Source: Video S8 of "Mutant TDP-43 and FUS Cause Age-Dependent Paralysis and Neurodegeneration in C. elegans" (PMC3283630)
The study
The authors made transgenic worms carrying full-length, untagged human TDP-43 or FUS, wild type or with an ALS-linked mutation, under the unc-47 promoter, which drives expression in the 26 GABAergic motor neurons. They test what these proteins do to the worms' movement and neurons.

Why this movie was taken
It belongs to a set filming each strain in liquid culture at time 0 and after 6 hours. This one shows the wild-type human FUS strain (wtFUS) after 6 hours. Age-synchronised worms were put as young adults into a 96-well plate (20 µl and 20–30 worms per well, 20°C, on a shaker). One well is seen through a stereomicroscope, in greyscale transmitted light; there is no fluorescent marker. Single panel, no printed clock or scale bar. The methods state 300 frames per second; whether the file's 299 frames keep that timing is unsure.

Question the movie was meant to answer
How do wtFUS worms move, and how many of them move, after 6 hours in liquid?

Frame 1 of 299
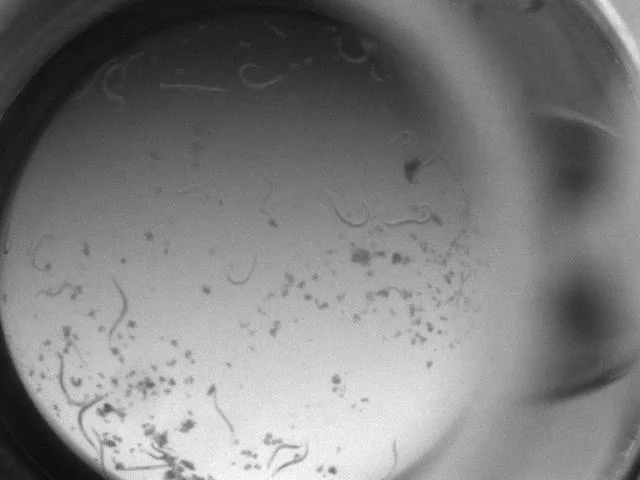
These young adult worms swim by bending the body alternately to the dorsal and ventral side. Cholinergic motor neurons contract the muscle on one side while GABAergic D-type neurons, 19 of the 26 GABAergic cells, relax the opposite side. In other work, worms lacking GABA signalling contract both sides at once and shorten when touched, and they cannot sustain fast undulation. Here those GABAergic cells carry untagged wild-type human FUS, an RNA-binding protein that is mostly nuclear in healthy neurons. The movie asks whether this inhibitory arm still supports swimming after 6 hours, when fatigue could add to any neuronal defect. Healthy worms also pause during long swims, so a still worm is not necessarily paralysed.

At this moment the worms hold varied postures: several are curved into the C-shape typical of a swimming stroke, one near the middle of the left side forms a shallow bend, another beside it is more sinuous, and a few lie nearly straight. Such variety would fit animals caught at different stroke phases, but paralysed worms can also rest curved, so one frame cannot say who is moving. The unlabelled contrast shows body posture only; it reveals neither FUS nor the neurons, and the scattered clumps are probably food or debris.

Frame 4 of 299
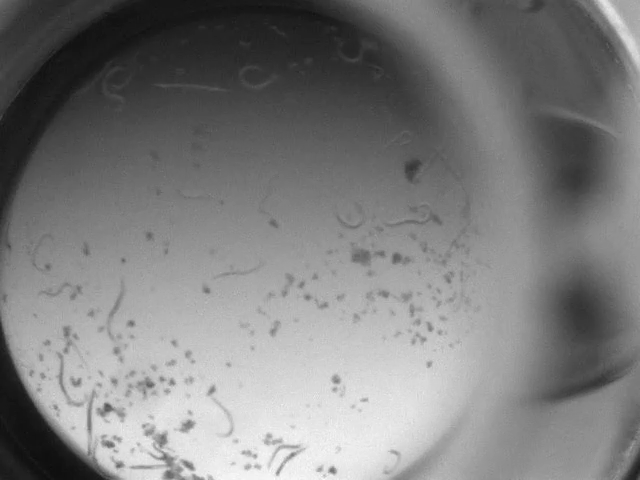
Several wtFUS worms are actively swimming after 6 hours, so their motor circuit can still switch contraction from one side of the body to the other. The worm near the centre of the well opens from a deep C to an almost straight, slightly S-shaped body, first at one end and then along the rest. The worm touching a clump below it deepens its bend, another on the right closes its C almost into a ring, and one beside the wall straightens. Their different phases argue against shared drift in the fluid.

Straightening requires muscle on the shortened side to let go, probably with help from D-type GABA release, although elastic recoil of the body could contribute. Other worms, including the sinuous one near the left wall, barely change; this is too short to call them paralysed.

In other work young adults swim at about 2 cycles per second, so a quarter-stroke in three frames suggests roughly 25–30 frames per second, not 300.

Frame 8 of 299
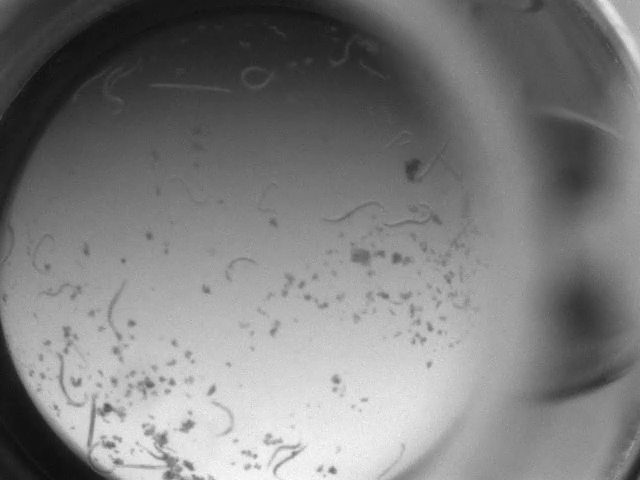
Several wtFUS worms are now carrying strokes through to the next bend, so contraction and relaxation still alternate in them after 6 hours. The worm near the centre goes from a weak S to a deep arch. One end curls first while the other keeps its opposite curvature, then the new bend takes over the whole body. That sequence fits a travelling wave, with motor neurons activating muscle on one side while D-type GABA release probably relaxes the other. The leading end may be the head, but this view cannot identify it.

The worm that had nearly closed into a ring opens into a long S, and one by the lower wall uncurls. Another bends sharply beside a straight neighbour that hardly changes. Such unequal behaviour could reflect pausing, fatigue or impairment; the sinuous worm near the left wall also remains still.

From deep C to opposite arch, the central worm took about seven frames, which supports the earlier estimate of roughly 25–30 frames per second if it swims at about 2 cycles per second.

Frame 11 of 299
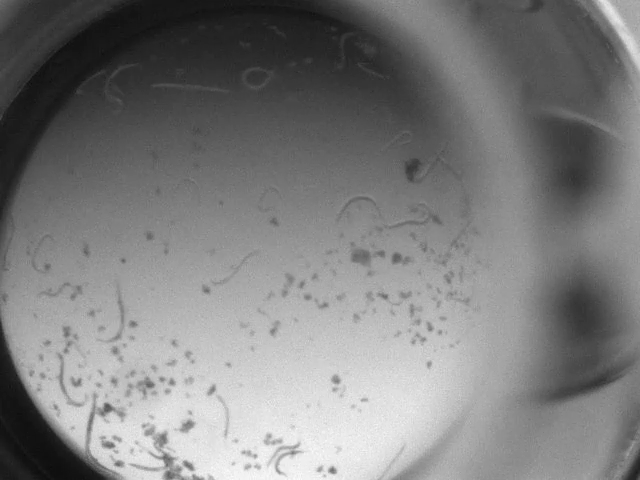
Bending waves continue to reverse along the bodies of several wtFUS worms, so alternating dorsal and ventral contraction persists after 6 hours. The slender worm left of centre shows it best: its bend first straightens, then its lower end curls to the opposite side and the new curve spreads inward, making a hook. Muscle on the formerly shortened side must let go as the other side contracts; D-type GABA release probably helps, though stretch feedback and recoil could contribute. The central worm reopens its arch into a shallow S, starting the return stroke, while a worm on the right goes from long S to arch.

The sinuous worm, the J-shaped worm near the left wall and the ring-shaped worm near the far wall hold their postures while neighbours complete much of a stroke. They could be resting, fatigued or impaired. By the lower wall, the sharply bent worm has opened and flattened along the wall, and its straight neighbour, lying end to end with it, begins a slight bend. These two animals are therefore both moving, out of step with each other.

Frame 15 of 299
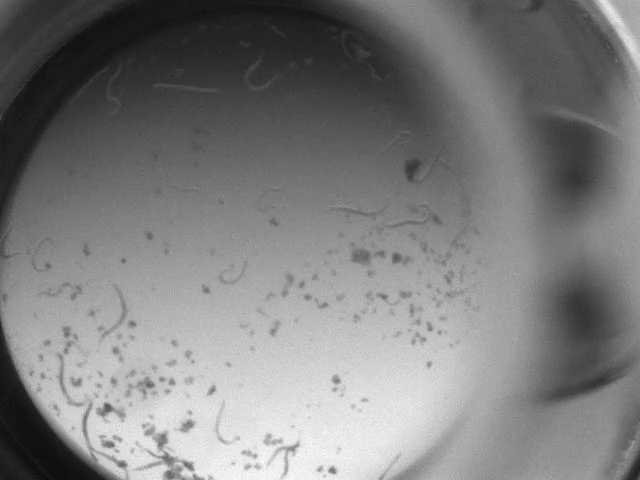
The wtFUS worms' swimming rhythm has nearly come full circle in at least one animal: the central worm, a deep C at the start, then an opposite arch, now curls one end from its shallow S into a hook, nearing its original bend. That is about one cycle in 14 or slightly more frames, supporting roughly 30 frames per second if the rate is near 2 Hz. The slender worm left of centre sharpens its hook, then the bend moves from the lower end to mid-body as that end straightens. This fits a wave relayed along the body by motor neurons and stretch feedback, with D-type inhibition probably helping the earlier-contracted muscle relax.

The ring-shaped worm near the far wall, which I listed as still, opens into a hook, so it was only holding a bend. The sinuous worm, the J-shaped worm and a straight worm near the far wall still do not stroke; pausing, fatigue and impairment all remain possible.

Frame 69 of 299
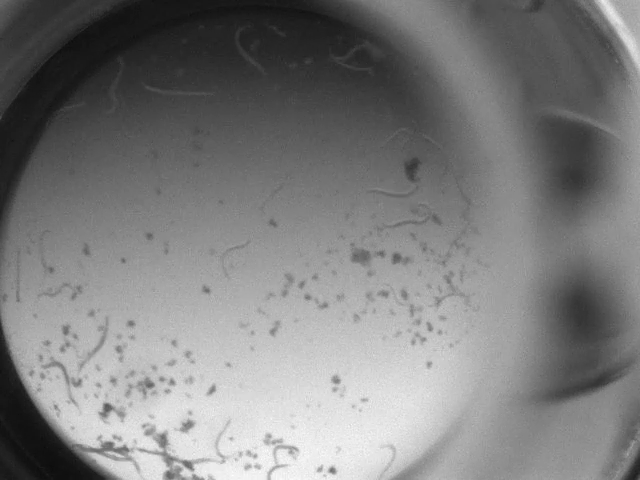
The wtFUS worms still swim with full, two-sided strokes after several more cycles, but they do not share one tempo. The slender worm left of centre bends to one side, straightens through an S, arches the other way and returns in about 14 frames, much as before. Its alternating activation and release of muscle on the two sides is therefore sustained, probably with D-type GABA cells helping the release, although stretch feedback and recoil could contribute. The worm first seen touching a clump above the lower wall also reverses its bend fully, but needs about 25 frames per cycle, so its motor rhythm already runs at little more than half that pace.

Other worms move more slowly still. The worm just below the slender one, toward the wall, has changed from a J to a bent S since the last note and now holds it for a whole stroke of its neighbour. The J-shaped worm near the left wall first tightened its hook and then unbent over roughly 40 frames before settling. Neither is simply paralysed; slow or intermittent motor drive, from quiescence, fatigue or weak relaxation, fits better.

The straight worm near the far wall, earlier still, now arches and straightens again. The sinuous worm near the left wall has barely changed throughout, so it is the stronger candidate for immobility.

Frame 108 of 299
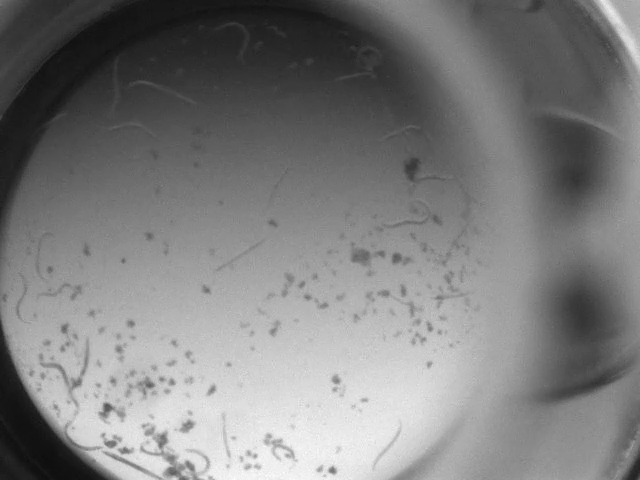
Fast swimming persists in some wtFUS worms while others drop out of it. The worm against the left wall, straight in the last note, now runs a full two-sided cycle in about 14 frames, with the bend passing along its body before the opposite curve forms. The slender worm beside the bent-S animal and one near the far wall also keep stroking, so alternating contraction and release have not clearly slowed in these animals.

The worm first seen touching a clump above the lower wall has nearly stopped. It used to reverse its bend within 10–15 frames; since the last note it has held one bend and relaxed only gradually, over about 30 frames, to almost straight. The central worm also finishes an arch, straightens and stays nearly straight for more than half a cycle. Motor drive has probably paused in both, leaving neither side dominant. Simultaneous contraction from poor inhibition could also straighten them, but no clear shortening is visible, and fatigue remains possible.

The bent-S worm holds its posture and the J-shaped worm changes only slowly, while the sinuous worm remains immobile. Posture alone cannot attribute these stops to FUS.

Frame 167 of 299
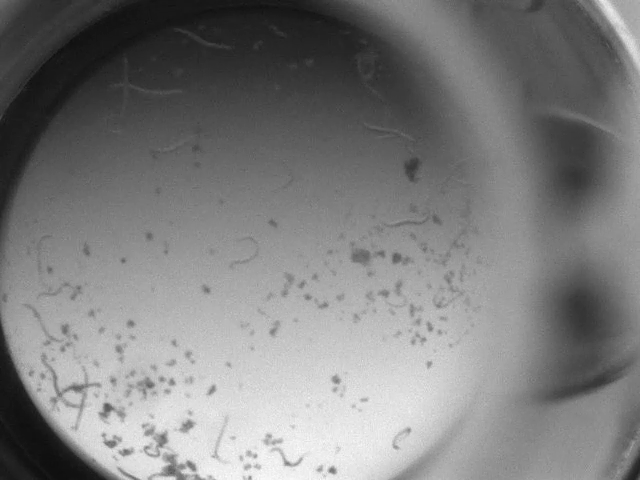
The central wtFUS worm has restarted its swimming program, so its earlier straight posture was a pause rather than paralysis. It now arches, opens through a near-straight S and hooks the opposite way. Its motor neurons can therefore stop and re-enter alternating drive, which argues against persistent co-contraction. Its rhythm is slower than at first, however: like bends now return after about 20 frames instead of about 16. The worm first against the left wall again completes a two-sided cycle in about 14 frames, and worms by the far and lower walls still reverse their bends, so excitation and D-type inhibition are probably still coordinated in these animals.

Slow movement is a separate state from immobility. Since the last note the J-shaped worm curled into a C and reopened over about 40 frames, and the former clump-touching worm by the lower wall bent to the opposite side and straightened again at a similar pace. Their muscles can still contract and relax, but at a fraction of swimming speed. The sinuous worm alone has kept its shape and place.

Near the lower left wall, swimmers have crossed the bent-S worm and it shifted as they did so. Contact is probably displacing it, and individual strokes there are uncertain.

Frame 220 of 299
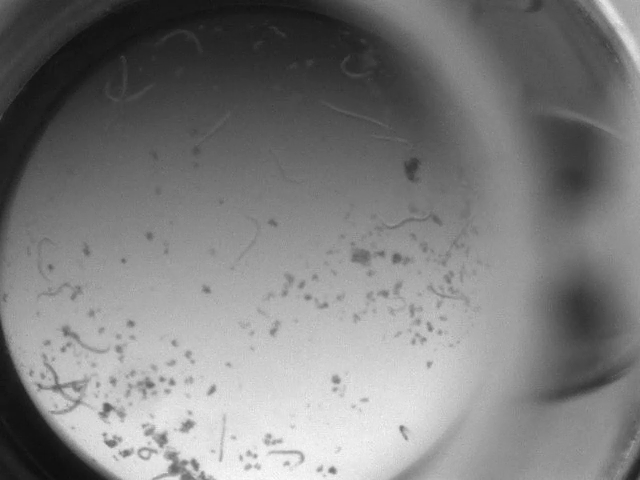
The wtFUS population now divides more clearly into rhythmic swimmers, slow benders and one still worm. The worm that was against the left wall, now apparently beside nearby clumps, reverses its arch and returns in about 12 frames, so fast alternation of contraction and release survives. The central worm instead holds its arch and opens only to a shallow S over roughly the same time. Its motor drive has probably weakened or paused briefly; slower release from poor D-type inhibition is possible, but its fast strokes earlier make a fixed defect less likely.

The J-shaped worm closed into a tight C after the last note and has since partly reopened, a slow one-sided bend lasting about 50 frames. By the lower wall, the straight worm is the animal that swam at the start: it kept a hooked end after the last note and took about 40 frames to straighten. The hooked worm beside it has changed gradually from a V to a hook. These animals hold still over a single swimming cycle yet move over several, so they are not paralysed; slow drive, quiescence or fatigue fits better.

Among the crossed worms by the lower left wall, one keeps its S-shaped posture while others stroke across it, so contact alone does not drive its bending. The sinuous worm remains unchanged.

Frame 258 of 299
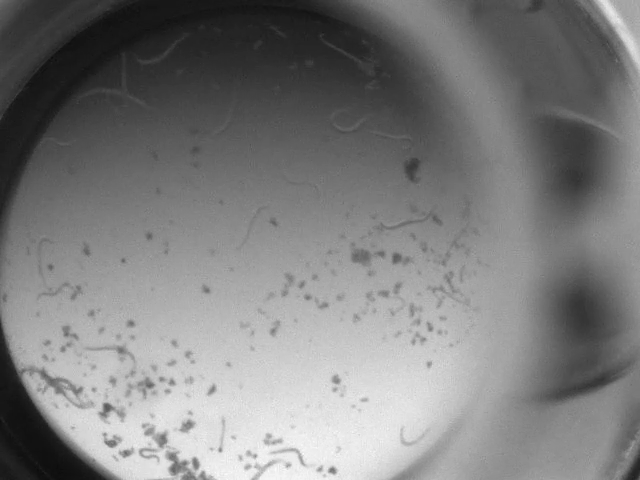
The wtFUS worms still swim late in the clip, and the central animal has regained full two-sided strokes: it goes from an arch through near-straight to the opposite hook and back to an S in about 14 frames. Arch to opposite hook takes about 9 frames, so a whole cycle would need about 18, a little slower than the 16 or so at the start. Its slow stroke in the last note was therefore a temporary drop in motor drive, not a lasting failure to relax the shortened side, although its tempo has not fully returned.

The worm among the clumps has shifted the other way. It now stays nearly straight, with only shallow bends, for most of a cycle before one end curls sharply. Its drive is probably weak or intermittent, though contact with clumps could also restrain it.

A small ring-shaped worm near the lower wall opens into a tight S, so it is not fixed in a coil. Crossed neighbours at the lower left keep moving, but their overlap makes it unsafe to follow the still one. The straight worm by the lower wall, an early swimmer, has now stayed straight since the last note. The J-shaped worm opens only slightly and the sinuous worm remains unchanged. Such long stillness could be quiescence, fatigue or impairment.

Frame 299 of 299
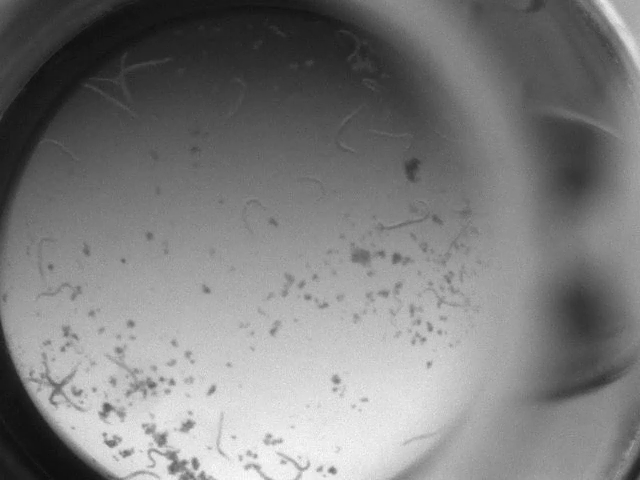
The wtFUS population ends the clip with fast swimmers still active, and another weak spell proves reversible. The worm among the clumps goes from nearly straight to one arch, through an S to the opposite arch and back in about 14 frames, so neither the clumps nor a fixed defect was holding it back. The central worm also hooks to one side and then the other, but its cycle takes about 18 frames, slightly longer than at the start. A hooked worm at the right of the lower wall bends to one side and then the other. Excitation and D-type inhibition probably remain coordinated in these animals.

The crossed worms collapse together, then reopen into a star after about 14 frames. That is the ordinary stroke period, so each worm swimming at its own rate could produce it without coupling by contact.

The straight worm by the lower wall has slowly bent its lower end and keeps that hook, so it can still contract, though far from its early swimming pace. The sinuous and J-shaped worms stay still. This movie supports sustained but intermittent swimming alongside a slow minority; attributing the slowness to FUS, fatigue or quiescence needs the control and time-0 movies.

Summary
These worms swim by passing a bend along the body and then reversing it. Excitatory motor neurons contract one side, while D-type GABA neurons, which carry wtFUS here, probably help the other side let go. The central worm went from a deep C (frame 1) to an opposite arch (frame 8) and neared its first bend by frame 15. The fastest worms repeated their strokes about every 14–15 frames, early and late; a worm by the far wall kept 14–17. If healthy swimming is near 2 Hz, the clip runs at roughly 30 frames per second and lasts about 10 seconds.

Drive was intermittent and differed between worms. The central worm paused around frame 108, restarted, slowed again before 220 and recovered, but its cycle lengthened from about 16 to 18 frames. One worm above the lower wall swam at about 25 frames per cycle until frame 70, then became a slow bender that lay straight from about 216 to 261. The J-shaped worm also bent and reopened slowly, curling near frames 25, 122 and 192. The curved worm against a clump right of centre gradually opened its coiled end. Only the sinuous worm never visibly moved.

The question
The movie answers this partly. After 6 hours many wtFUS worms still swim with full two-sided strokes, some pausing and restarting. Most of the others are slow rather than paralysed, and one clear candidate stays still throughout. I would not give a percentage: worms overlap, lie in shadow near the far wall and mix with clumps, and ten seconds is short for telling quiescence from paralysis. The study's non-transgenic worms after 6 hours repeat their strokes mostly about every 17–18 frames, and its GFP-only transgenics about every 17, so wtFUS swimmers are not evidently slower. Both of those wells and the wtFUS well at time 0 also contain worms that barely move over about two strokes. In the mutant FUS well at 6 hours, most visible worms look still over that span. These are single wells, so they do not settle how many worms wtFUS slows.

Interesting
1. A swimmer becomes a slow bender within seconds. The worm above the lower wall fell from 25-frame cycles to bends lasting tens of frames, while its neighbours kept swimming. It may have been entering quiescence. In other work wild-type worms in liquid alternate swimming with quiescent bouts, and GABA-deficient worms show more quiescence (PMC2834598), so quiescence and weak inhibition are not exclusive explanations. I am confident of the slowing, but its cause is a guess. Test: film single wtFUS and control worms for an hour and compare bout lengths.

2. The bent-S worm holds still until about frame 43, shifts and creeps until about 80, and holds again until about 132. It then shifts as swimmers already touching it cross its body. This could be a quiescent or fatigued worm pushed passively; locomotor fatigue follows a 90-minute swim in other work (PMC5385602). I am confident of the holds, but not of the cause. Test: film isolated worms with muscle calcium imaging.

3. The sinuous worm keeps several bends, unlike the single C of swimmers. It could be arrested in a crawl-like posture, quiescent or dead; its cause is a guess. Test: touch it and watch how fast it undulates afterwards. Shrinking alone would not identify GABA loss, because wild-type worms also shrink when touched harshly, whereas GABA mutants undulate slowly afterwards (PMC7986531). Then image its GABAergic neurons with a reporter.

